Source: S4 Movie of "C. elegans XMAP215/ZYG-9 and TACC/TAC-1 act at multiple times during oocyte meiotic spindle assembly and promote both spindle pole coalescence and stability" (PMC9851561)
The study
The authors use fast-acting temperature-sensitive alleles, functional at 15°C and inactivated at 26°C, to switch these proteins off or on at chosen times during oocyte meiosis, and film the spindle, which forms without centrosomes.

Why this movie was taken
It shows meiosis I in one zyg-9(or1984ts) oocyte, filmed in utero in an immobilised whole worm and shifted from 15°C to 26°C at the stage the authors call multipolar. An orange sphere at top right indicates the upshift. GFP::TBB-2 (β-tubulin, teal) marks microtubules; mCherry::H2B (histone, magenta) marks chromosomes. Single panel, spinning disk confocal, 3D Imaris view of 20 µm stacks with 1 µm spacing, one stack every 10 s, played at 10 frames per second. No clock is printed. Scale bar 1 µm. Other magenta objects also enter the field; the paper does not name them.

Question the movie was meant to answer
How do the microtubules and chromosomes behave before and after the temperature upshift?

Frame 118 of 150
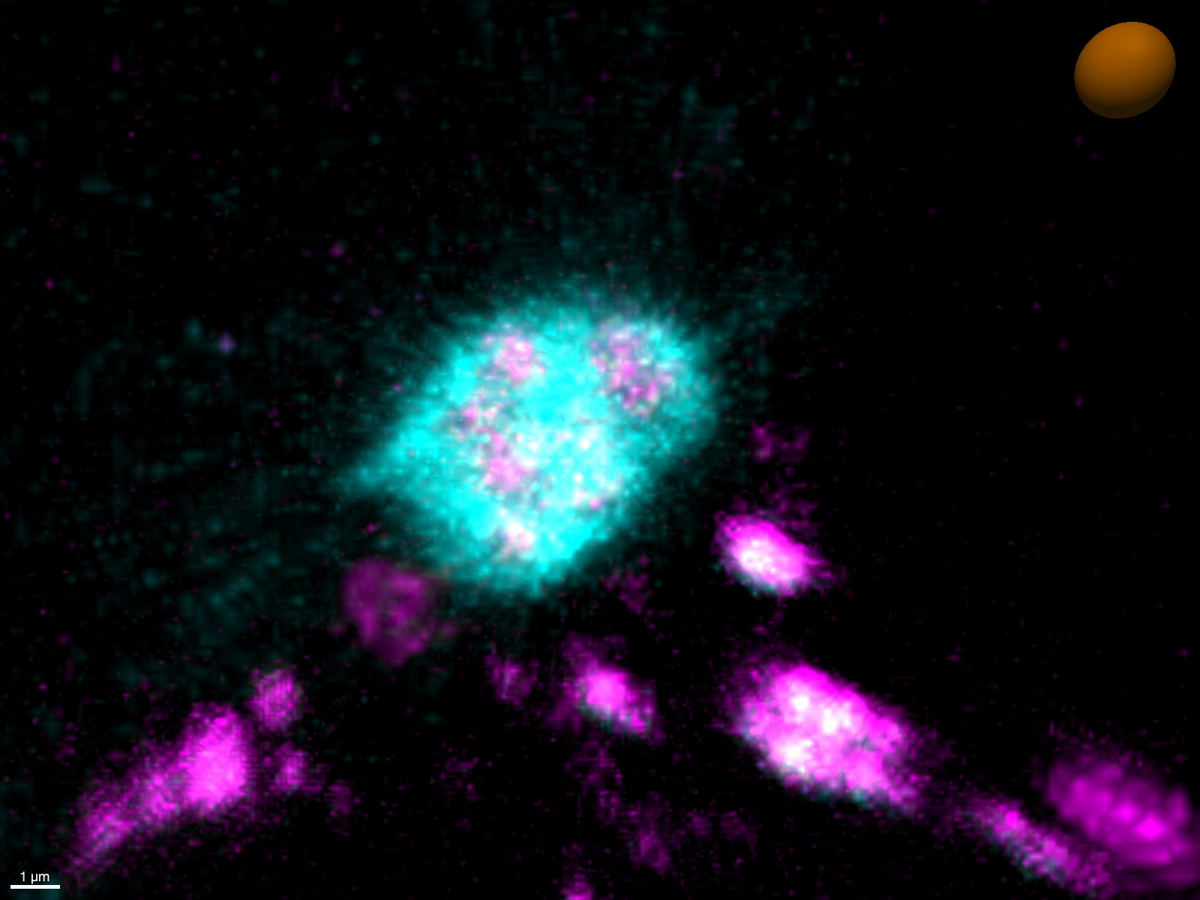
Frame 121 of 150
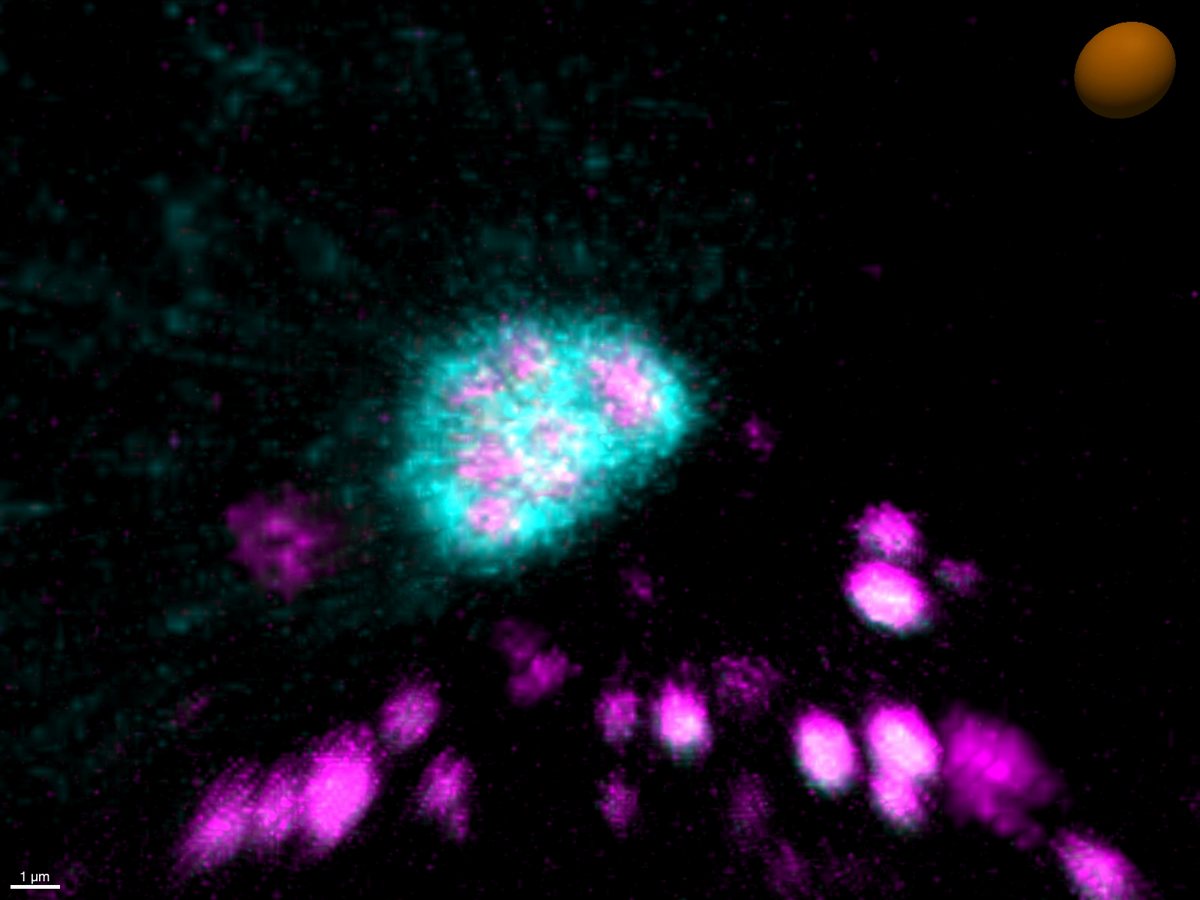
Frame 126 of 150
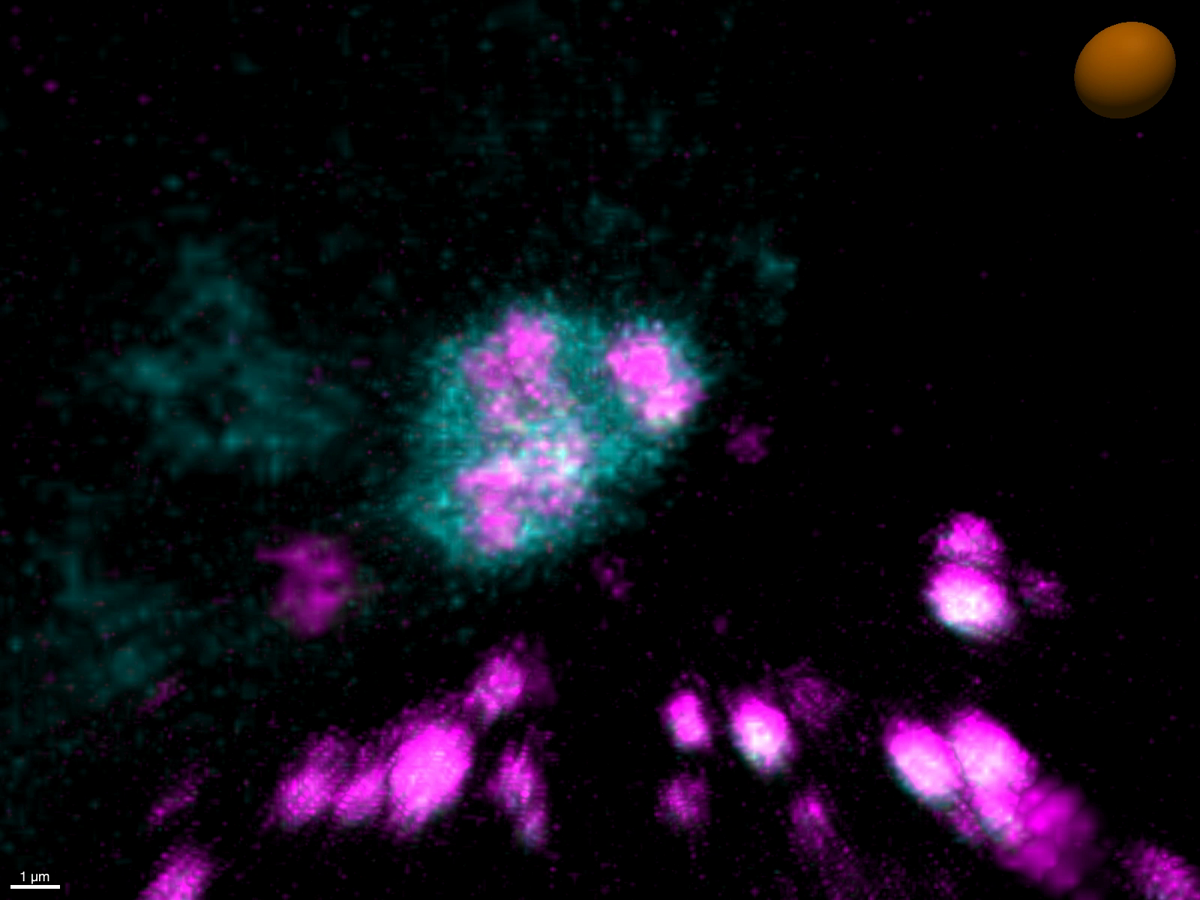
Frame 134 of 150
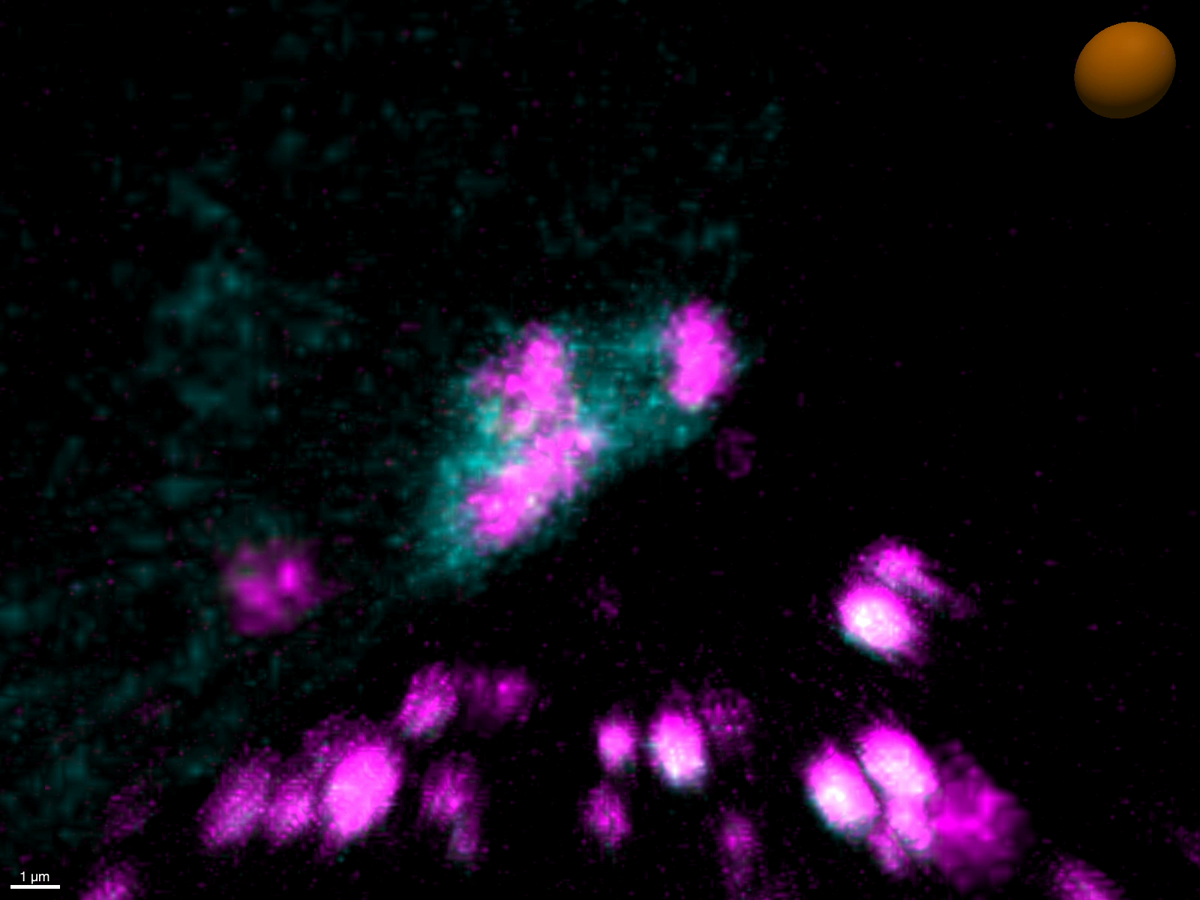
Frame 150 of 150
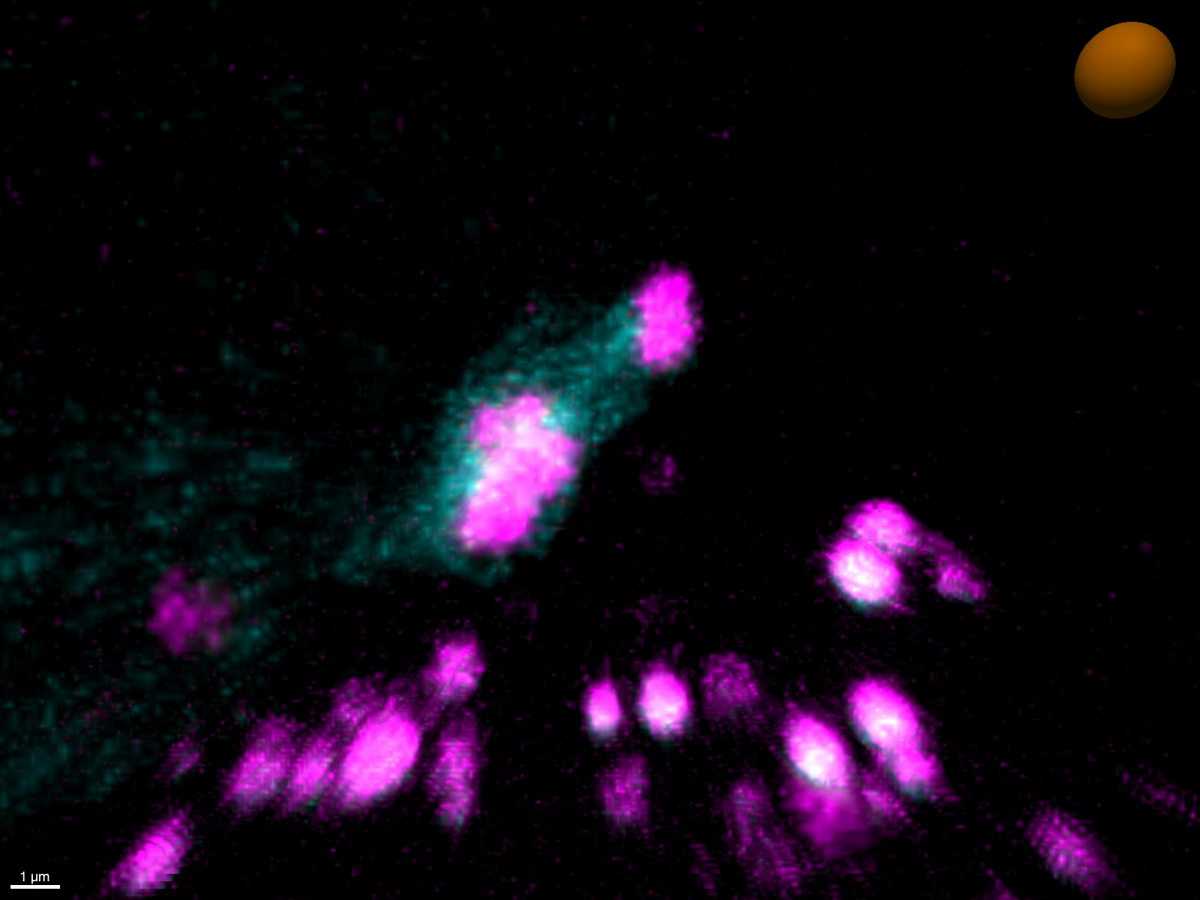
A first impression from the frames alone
A mass that never became clearly bipolar separates along one axis, set from the absorbed side-pole end. Seen: the multipolar array collapses to a rounded mass with no clear pair of poles. The end that took in the side pole then tapers around one H2B body (frames 120-126), and that same body moves away (frames 128-150) with a microtubule column behind it. Inference: a remnant of the dominant pole may survive the collapse and set the late separation axis. Alternatively, central-spindle microtubules may set an axis afresh between whichever chromatin masses already lie farthest apart. The background does not explain how one axis arises from a disordered mass.

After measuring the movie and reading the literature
Three-pole spindle splits three ways, then two rejoin
In this worm egg cell a three-pole spindle collapses without fully losing its layout, its chromosomes part into three groups as the paper scores, and two of the groups close up again, so the late split only looks like separation along a single line.

The decisive tests are missing. No pole marker was filmed here, the view is a projection, and pole position cannot be told apart from chromosome position. A dominant-pole rule, tested in two other oocytes, failed in both (0 of 2).

What is seen in this one oocyte is a real departure of the upper-right chromatin body from the end that absorbed a pole, but neither an axis-less mass nor, at first, a single axis. Up to 37% of the tubulin pixels in the compact mass are clipped, which hides structure. In the green channel a tip remains visible to about frame 119-120. The farthest-reaching part of the mass faces that side in 18 of 19 frames up to frame 116, though only 5 of 8 afterwards. The mass stays elongated, 1.3-1.6, from frame 102 to 120; before that the axis depends on threshold.

The chromosomes form three bodies in 14 of 14 frames from 119 to 132, and two in 12 of 12 frames from 139 to 150. Two bodies drift from 1.8 to 2.7 micrometres apart, never with a full gap, and then close to 1.35. The neat two-body line is therefore the end state. The paper's Fig 2B marks three poles, then three sets, at a time that maps to about frame 131, chosen as the frame that best displays the number of sets.

The closing repeats clearly in S5, where a detached side body is joined again by the last frames, and is unclear in S2. Depth overlap, rotation and H2B clipping remain possible causes.

Could a pole outlast the collapse? The paper's S7 Fig B shows ASPM-1 in two domains on compact spindles in 3 of 3 zyg-9(or1984ts) rows. That makes the reader's idea of surviving pole material plausible in general, but it comes from other oocytes, ties no pole to a separation direction, and is my reading of stills.

Tripolar spindles giving three masses after ZYG-9 loss were already published from RNAi (PMC7328010) and are shown again here. Pushing from microtubules between the sets, known from ablation work, could supply the force but is untested here. What may be new is narrow: in 2 of 3 such oocytes whose movies I opened, a three-way start ended as two unequal groups.

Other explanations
(1) One surviving dominant pole sets a single axis: 0.1. For: tip and departing body share a side here. Against: three-way start; 0 of 2 other oocytes fit the dominant-pole form; chromosome position and pole position are confounded.
(2) Central-spindle microtubules set the axis afresh between the bodies already farthest apart: 0.4 as the force, compatible with the best reading. For: microtubules lie between the parting bodies, and ablation work found poles dispensable and the central spindle essential (PMC5684144). Against a wholly new axis: elongation on the same side is present from f102. Untested here.
(3) Rotation, depth overlap or H2B clipping produces the apparent closing: 0.45 for the closing, below 0.1 for the departure itself.
(4) Clipped tubulin makes the mass look pole-less: 0.7 as the reason for that impression. Not exclusive of the others.

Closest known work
Nearest: PMC7328010 (opened in passages): after zyg-9 RNAi some spindles become tripolar and segregate chromosomes into three masses. Same: outcome. Differs: RNAi, and no axis or closing in the passages read.
PMC9851561 (source, opened in passages and figures): same phenotype with ts alleles, marks this three-set outcome.
PMC5684144 (opened in passages): poles dispensable, inter-chromosomal microtubules push. Differs: not zyg-9, no tripolar case in passages read.
PMC9757581 (opened in passages): acute ZYG-9 loss fragments poles; no three-way anaphase axis seen.
PMC8963883 (abstract only): motors and pole stability.
Left as possibly new: only that a three-way start can close to two unequal sets (this oocyte and S5).

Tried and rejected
Tip intensity against rim: clipped to about f116, unusable. The focus angle of 25-45 deg in that call came from a search limited to 20-60 deg, so I dropped it and use the unrestricted farthest-sector count. Tubulin long axis after f127 varies with threshold. Long axis as a predictor failed in S2. Fixed three-cluster tracking was checked with a count that lets the number vary. Counting bivalents per set was dropped for H2B clipping; the right set's displayed share is 0.23-0.32. In S5 the component count picked up other bright bodies at f124-126, f150 and f156, so the closing there rests on the red view and the f146-154 sizes together.

